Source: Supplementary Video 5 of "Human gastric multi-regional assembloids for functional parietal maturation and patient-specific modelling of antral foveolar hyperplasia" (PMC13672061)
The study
The authors grow epithelial organoids from fundus, body and antrum biopsies of children's stomachs, let them self-assemble in floating collagen I in the order fundus-body-antrum into one multi-regional assembloid (MRA), and test its gastric functions.

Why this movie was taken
It is the histamine condition (100 μM, a stimulator of acid secretion) of a live acid assay; companion videos show control and histamine plus omeprazole (a proton pump inhibitor). Live MRAs were cut lengthwise and incubated with acridine orange (10 μM), excited at 488 nm. Green is emission at 500-550 nm, red at 600-650 nm; emission shifts towards red at about pH 3.5 or below. Three panels, left to right: fundus, body, antrum. Images were taken every 10 min; the methods describe 1 h of imaging (t0 to t5). No clock is printed, and the file has more frames than that, so some may be repeated or blended. The scale bar has no printed length. The donor is not stated.

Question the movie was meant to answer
Does the acridine orange signal change over time with histamine, and how do the three regions compare?

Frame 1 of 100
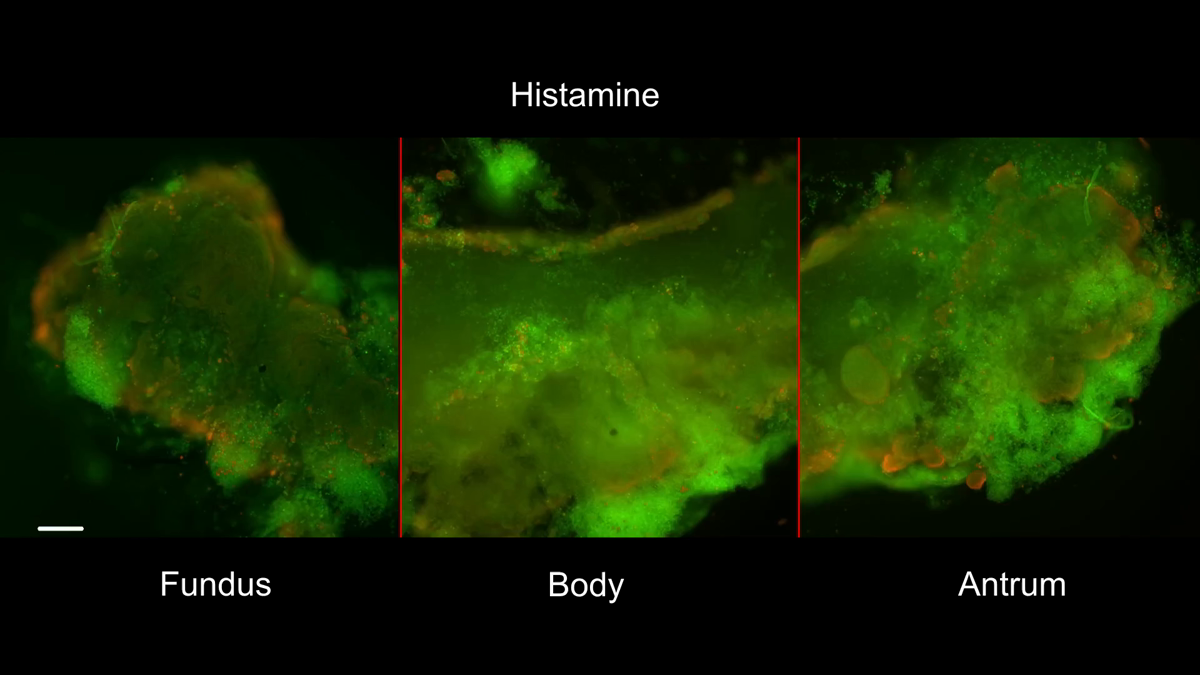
The assembloid is a lab-grown sheet of human gastric epithelium on collagen, cut lengthwise so that dye and histamine can reach its lumen. In the native stomach, acid comes from parietal cells, abundant in fundus and body glands and sparser in the antrum, where mucous and gastrin-secreting cells prevail. Histamine acts on their H2 receptors, raises cAMP and drives H+/K+-ATPase-bearing vesicles to fuse with the apical membrane, where the pump exchanges protons for potassium. Acridine orange, a weak base, becomes protonated and trapped in acidic spaces, and as it concentrates there its emission shifts to longer wavelengths. The assay asks whether that shift grows, and where.

At the start, short-wavelength emission dominates all three regions, so most dye sits in spaces that are not strongly acidic. It is strongest in granular clumps, probably loosely attached or shed cells. Long-wavelength signal already marks the fundus margin, a continuous band along one edge of the body, scattered puncta in the body's cell clusters, and rounded folds of the antrum. Since the antrum has it too, this baseline need not be parietal acid; lysosomes and RNA-bound dye can also emit there. The informative measure will therefore be each region's change from its own start.

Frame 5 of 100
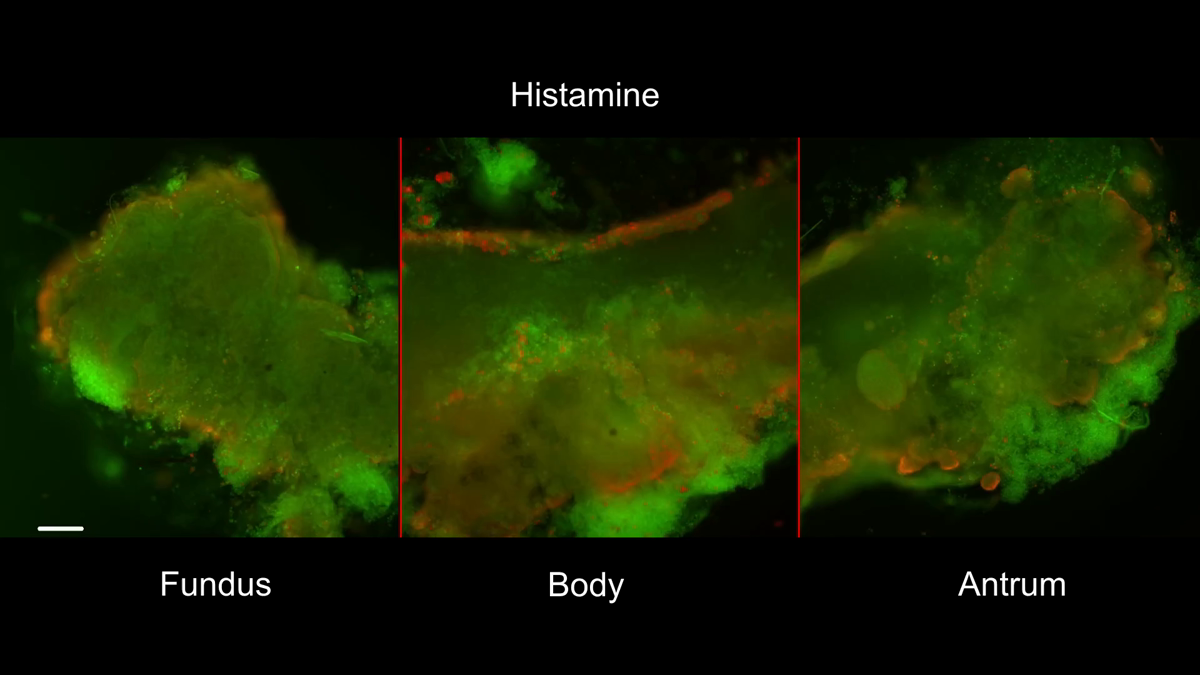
All three regions shift toward long-wavelength emission as one new image replaces the first, but for different reasons. In the body most of the shift is a loss of short-wavelength emission, down by roughly a fifth across tissue and clumps alike. On top of that, the edge band, the puncta in its cell clusters and a curved fold deeper in the tissue gain long-wavelength signal, the band by about 20%. Dye is therefore probably concentrating more in acidic spaces there, as expected if histamine is driving parietal cells to insert proton pumps apically, though continued lysosomal loading could contribute.

The fundus gains in both bands: its interior nearly doubles in long-wavelength signal and its rim rises by about 30%, as surface granules disappear. Dye entry and a change of focus fit this as well as acid does. The antrum has slid bodily, by about a third of the scale bar, and granular material has left much of its surface, exposing smoother epithelium. This supports the reading of the clumps as loosely attached or shed cells. The antral rims themselves are no brighter, so the higher ratio there comes from losing overlying short-wavelength signal and would not by itself mean acid secretion.

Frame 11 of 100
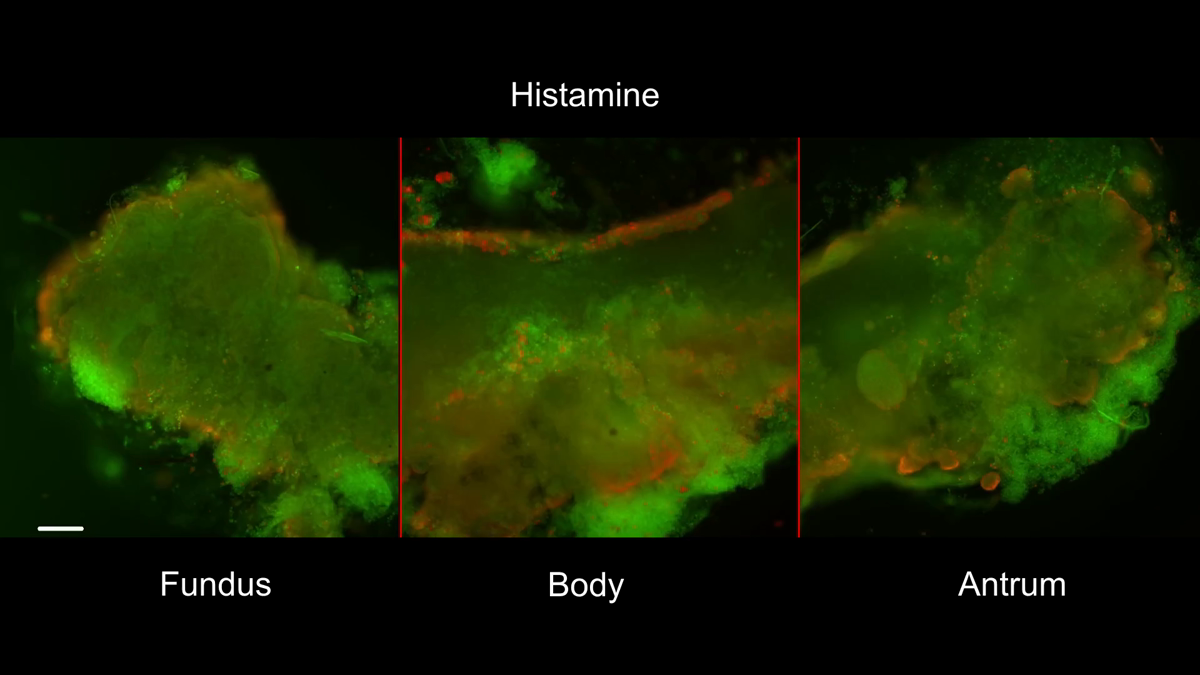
The three regions show no resolvable change in acid signal over this interval. In the body, the edge band, the puncta in the cell clusters and the deeper curved fold keep the same long-wavelength emission, and the fundus margin and antral folds also hold theirs. Even the loose granular cells stay in place, although live, cut tissue in fluid would normally drift slightly over 10 min. These frames therefore probably repeat or blend one acquisition.

The stillness is not evidence that parietal cells have reached a steady secretory state or that histamine has stopped acting. Nor can the body's earlier shift be turned into a rate, because frame number does not map evenly onto time. The regional pattern stands as before: the body has the most extensive long-wavelength signal, but without the omeprazole comparison its dependence on the proton pump remains open.

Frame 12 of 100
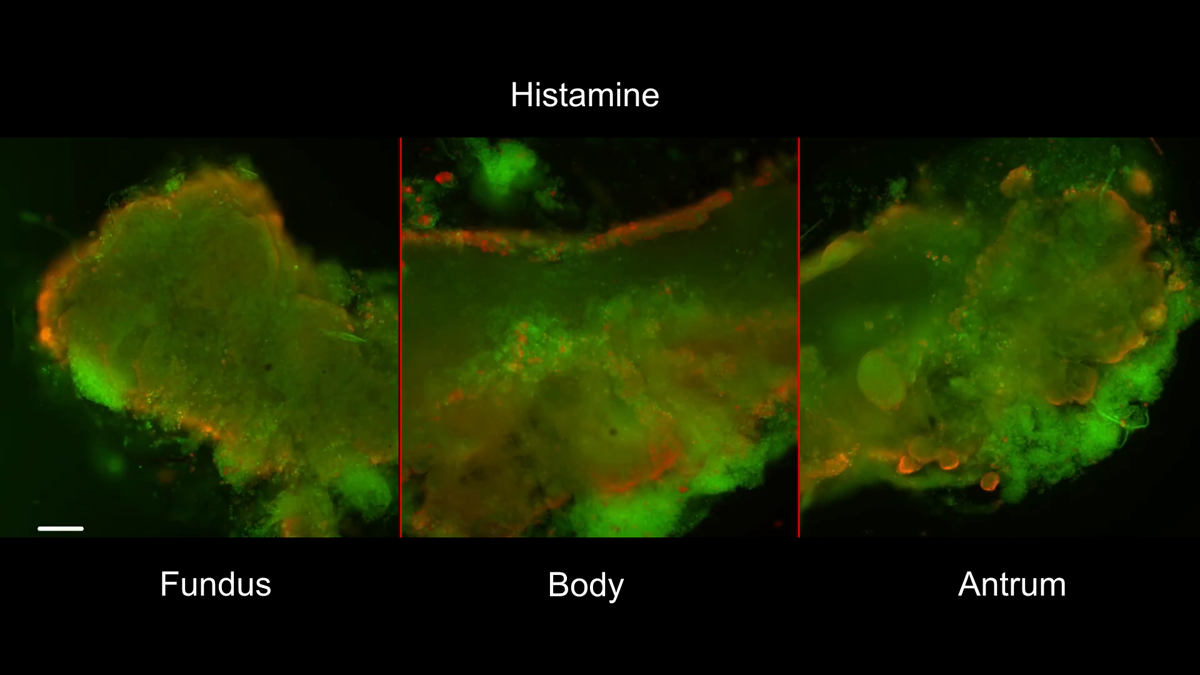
The fundic margin makes a real shift toward acid-trapped dye. Its long-wavelength emission rises by about a third while its short-wavelength emission barely changes, so added light or dye alone would not explain it. Histamine-driven proton pumping by parietal cells fits, and so does loading of lysosomes at the edge.

The antrum also brightens, with the rims of its rounded folds standing out while the folds stay in place, but its long- and short-wavelength emission rise together, by about 15% each. Its balance between the two hardly moves, so more dye or slightly better focus explains the antral gain at least as well as acid does. In a region where parietal cells are sparse, lysosomal loading could supply what is specific to the rims.

The body's edge band, puncta and deeper fold show no resolvable change, because a new image has entered the fundus and antrum panels but not the body's. The panels are therefore not synchronised frame by frame, and the body's earlier gain gives no true timing relative to the other regions.

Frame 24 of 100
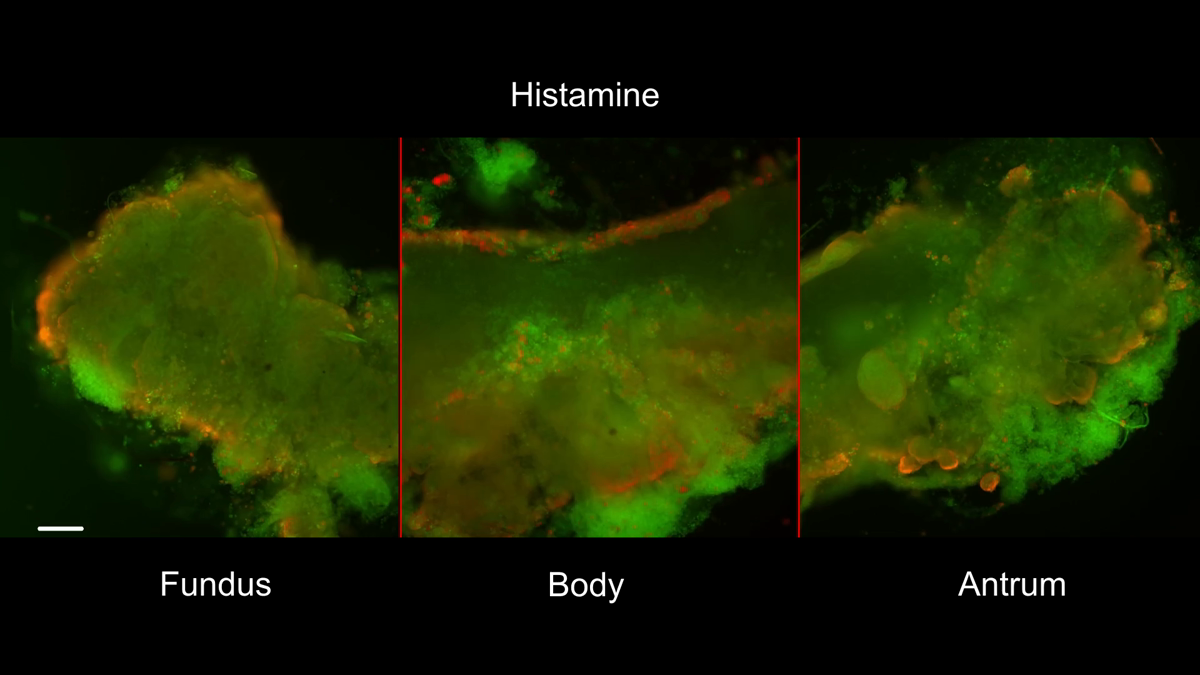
Acid-shifted signal rises a little further in two places: the fundic margin and loose cells beside the body's edge band. The fundic rim gains about 10% in long-wavelength emission with less change at short wavelengths, continuing its earlier rise. Parietal proton pumping or further lysosomal loading could produce it.

In the body the gain lies in discrete cells rather than across the epithelium. Loose cells just outside the edge band emit distinctly more strongly at long wavelength, while the band, the puncta in the cell cluster and the deeper fold stay about the same. These cells are probably concentrating dye in acidic compartments. Their detachment does not settle the source: isolated parietal cells are known to accumulate weak bases when they secrete, but shed or stressed cells also load dye into lysosomes.

The antral folds hold their shape and signal. The body's panel receives two new images in this interval, at different frames from the fundus and antrum, so small differences in order between regions carry no biological timing.

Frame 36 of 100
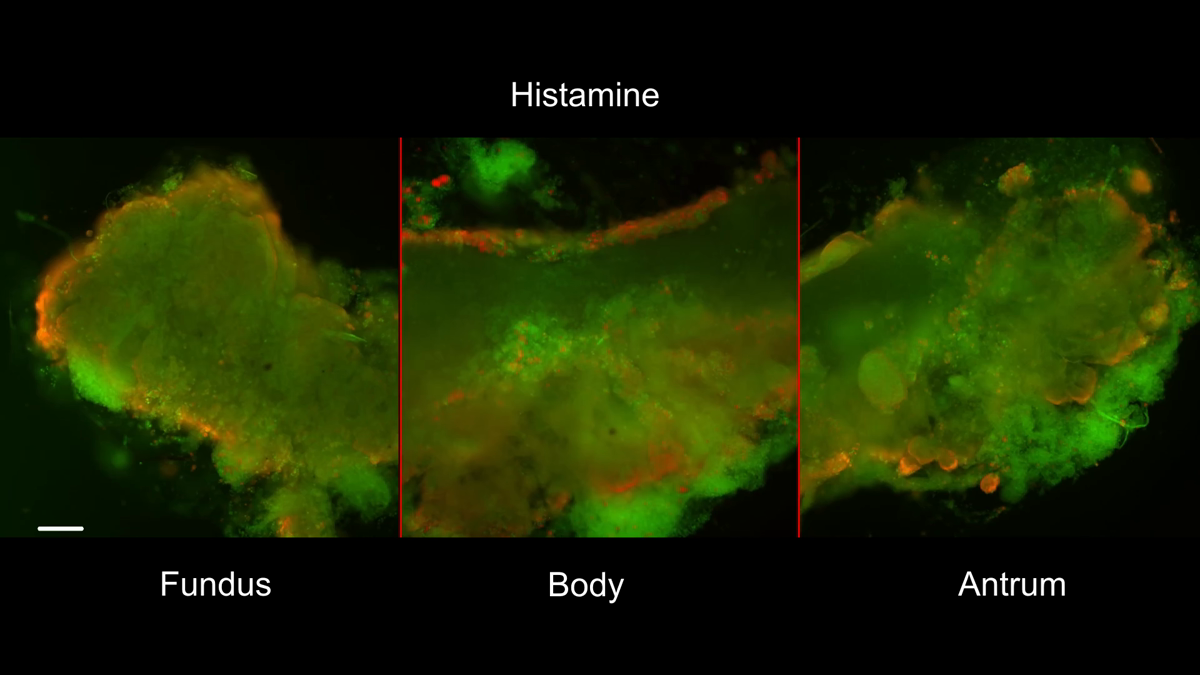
The fundic margin goes on trapping dye. Its long-wavelength emission climbs by about another 10%, in two roughly equal steps that match two new images, while the broad interior stays dominated by short-wavelength emission. A rise repeated in image after image is more convincing than a single jump. Histamine-driven parietal pumping fits, but lysosomal loading also fits, and an epithelium folded edge-on puts more dye-laden cells in the light path.

The antral folds along the lower margin begin to change form. Their smooth, thin rims break into coarse beads, and a round body detached beside them becomes knobbly and about 20% brighter at long wavelength without changing size. The cells there may be rounding up, contracting or loosening from their neighbours, and dye may be concentrating in them as they do.

The body's edge band persists and the loose cells beside it stay bright, but the deeper fold looks softer. Short-wavelength emission in its deep tissue starts to creep up, by about 6%, without a matching gain at long wavelength.

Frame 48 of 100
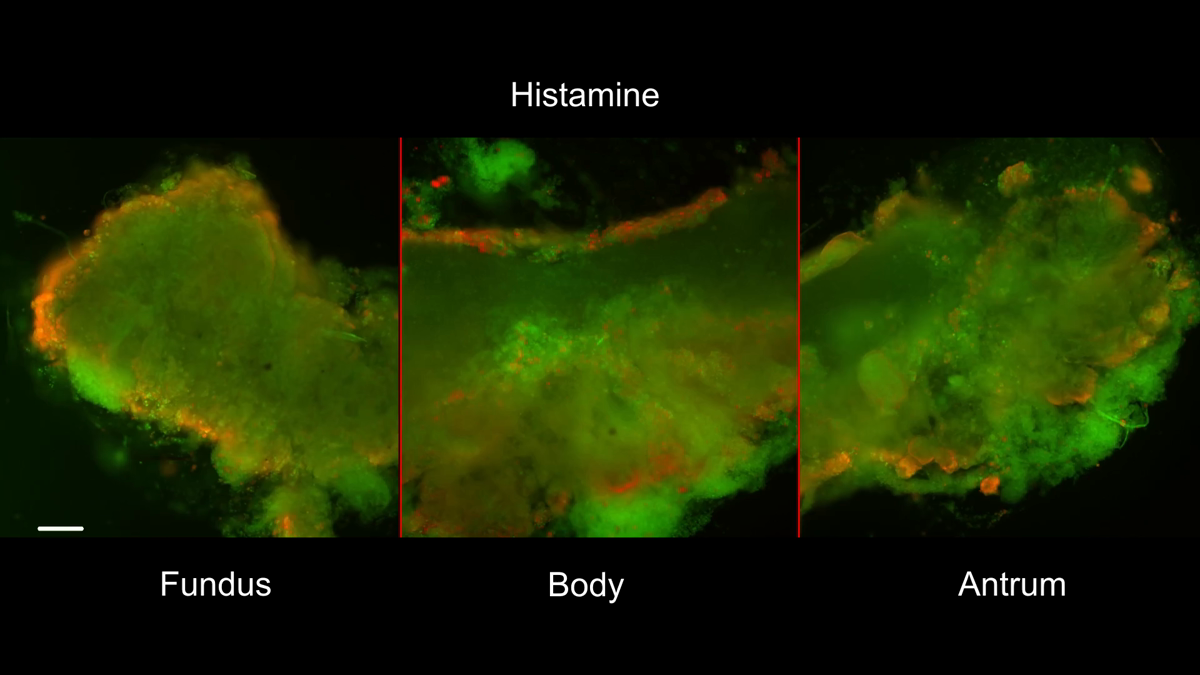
The lower antral folds crumple further while the fundic margin makes one of its larger gains. The antral change is progressive: the folds were already beaded, and over two new images their rounded outlines become lumpy and notched. The detached round body beside them turns knobbly and angular but keeps its size, and its long-wavelength emission rises by another 10%. Cells contracting or rounding under stress fit this better than simple shrinkage, although fluid loss from small closed lumens remains possible; acridine orange is a known photosensitizer of lysosomes (PMC9405350). The antral long-wavelength pattern is now confounded by shape.

In the fundus, the outer rim becomes broader and about 20% stronger at long wavelength, while the interior stays mainly short-wavelength. Parietal pumping fits, but lysosomal loading and outward movement of the edge are alternatives.

The body does not share this gain. Its edge band and deeper fold hold, the loose cells beside the band begin to lose contrast, and short-wavelength emission in the deep tissue rises by about another 6%. Its image changes midway through the interval and not in the final step seen in the other two regions, so the panels still advance separately.

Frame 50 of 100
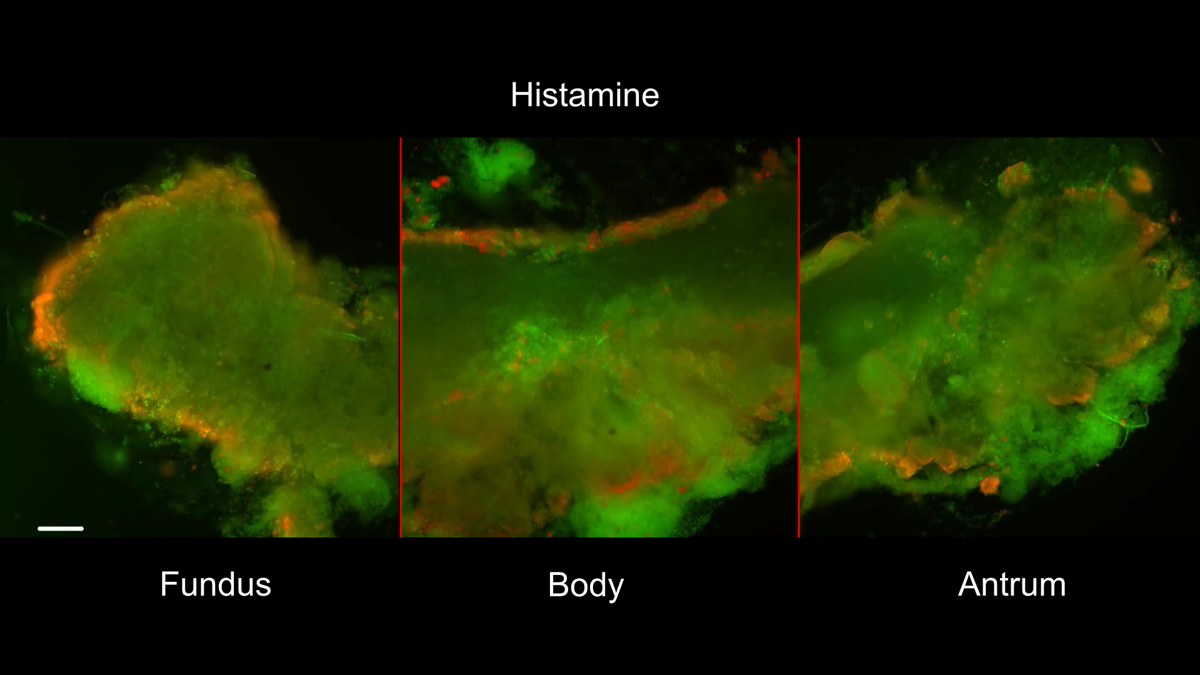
The epithelium shows no resolvable change in any region. The fundic rim and lower margin, the body's edge band and deeper fold, and the crumpled antral folds all keep the same shape and long-wavelength emission, and even the loose cells beside the fundus stay in place. These frames most likely repeat the acquisition that appeared just before, so they say nothing about whether parietal cells are still pumping or whether dye loading has levelled off.

For the same reason, the antral folds' unchanged shape does not show that their collapse is complete or irreversible. It does show that the angular outlines were not a one-frame blending artefact, though a lasting shift in focus could still contribute. The regional pattern stands: acid-shifted dye lies mainly along the fundic margin, in the body's band and deeper fold, and on antral rims, with its source unresolved.

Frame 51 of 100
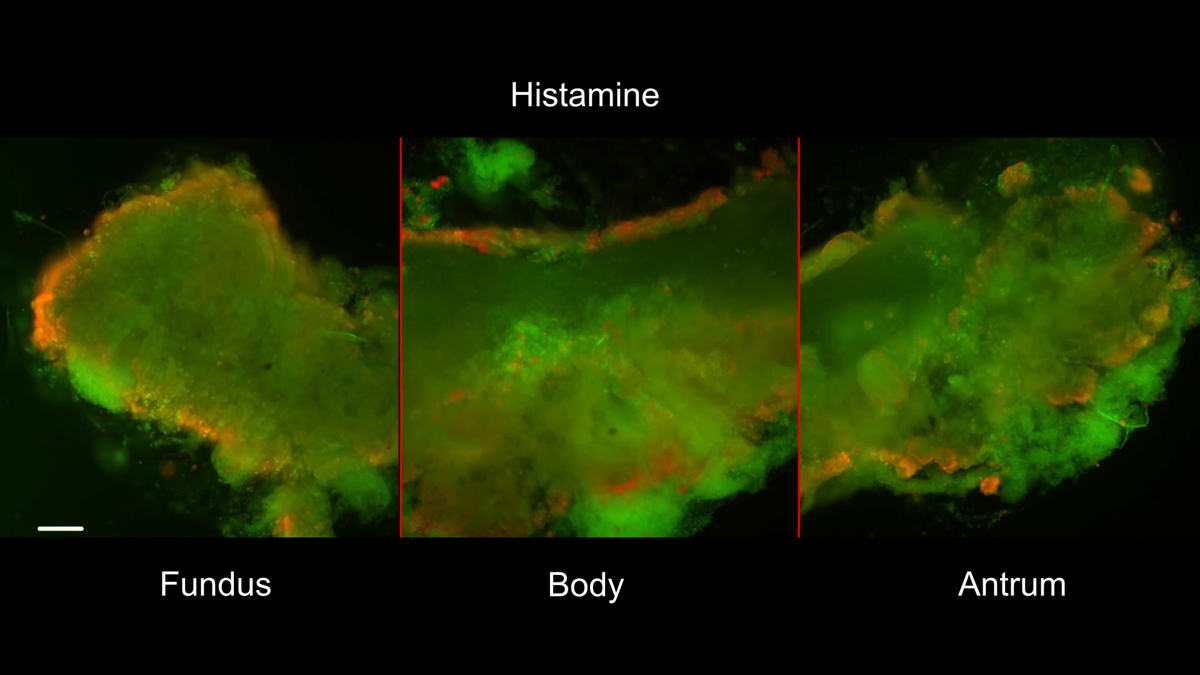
The body's deep tissue takes another small step toward short-wavelength emission, about 6%, with no loss from its main acidic sites. The edge band, the puncta in the cell cluster and the curved fold keep their positions and nearly the same long-wavelength signal. If those sites were losing their protons, they would release dye and dim as their surroundings brightened, and at this step that is not evident. More dye reaching the cytoplasm or binding nucleic acid in thick tissue could produce the rise.

The step marks a new image of the body: it continues the slow greater rise at short wavelength seen over the preceding images, and it is stronger in the deep tissue than in the loose short-wavelength clumps, so a display change is a poor explanation.

The fundic margin and the crumpled antral folds are unchanged because their panels still repeat the previous image. This interval adds no evidence for or against histamine-driven parietal secretion, and the long-to-short-wavelength ratio falls slightly in the body without any clear loss of acid.

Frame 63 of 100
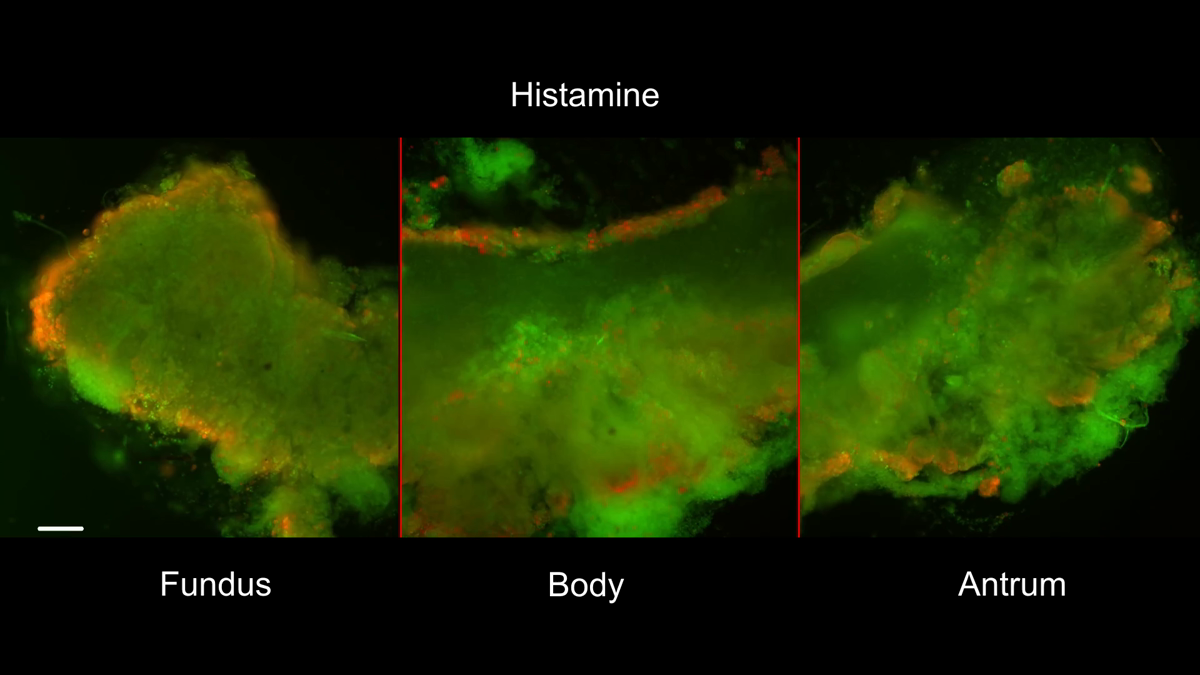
The antral tissue remodels while its acid-shifted signal starts to fade. A large oval fold in its interior loses its crisp outline and blends into the surrounding epithelium, and nearby surfaces become softer and more streaked. Along the lower margin the crumpled folds lose their sharp rims, and the detached body, which had been brightening, dims by about 15% at long wavelength. Short-wavelength emission in the antral interior meanwhile rises by about 8%. Dye leaving acidic compartments would give this pairing, but tilting or sinking out of focus would also soften and dim the rims. Fluid loss from a closed lumen could be contributing.

The fundic rim gains another 8% or so at long wavelength and broadens slightly outward. The body's deeper fold and edge band hold, but its deep tissue continues to brighten at short wavelength, by a further 8%.

The antral change arrives in two steps, each a new image, so it spans successive time points and does not come from blending two of them. The regions are now moving apart: the fundic margin keeps gaining while antrum and deep body drift toward short-wavelength emission.

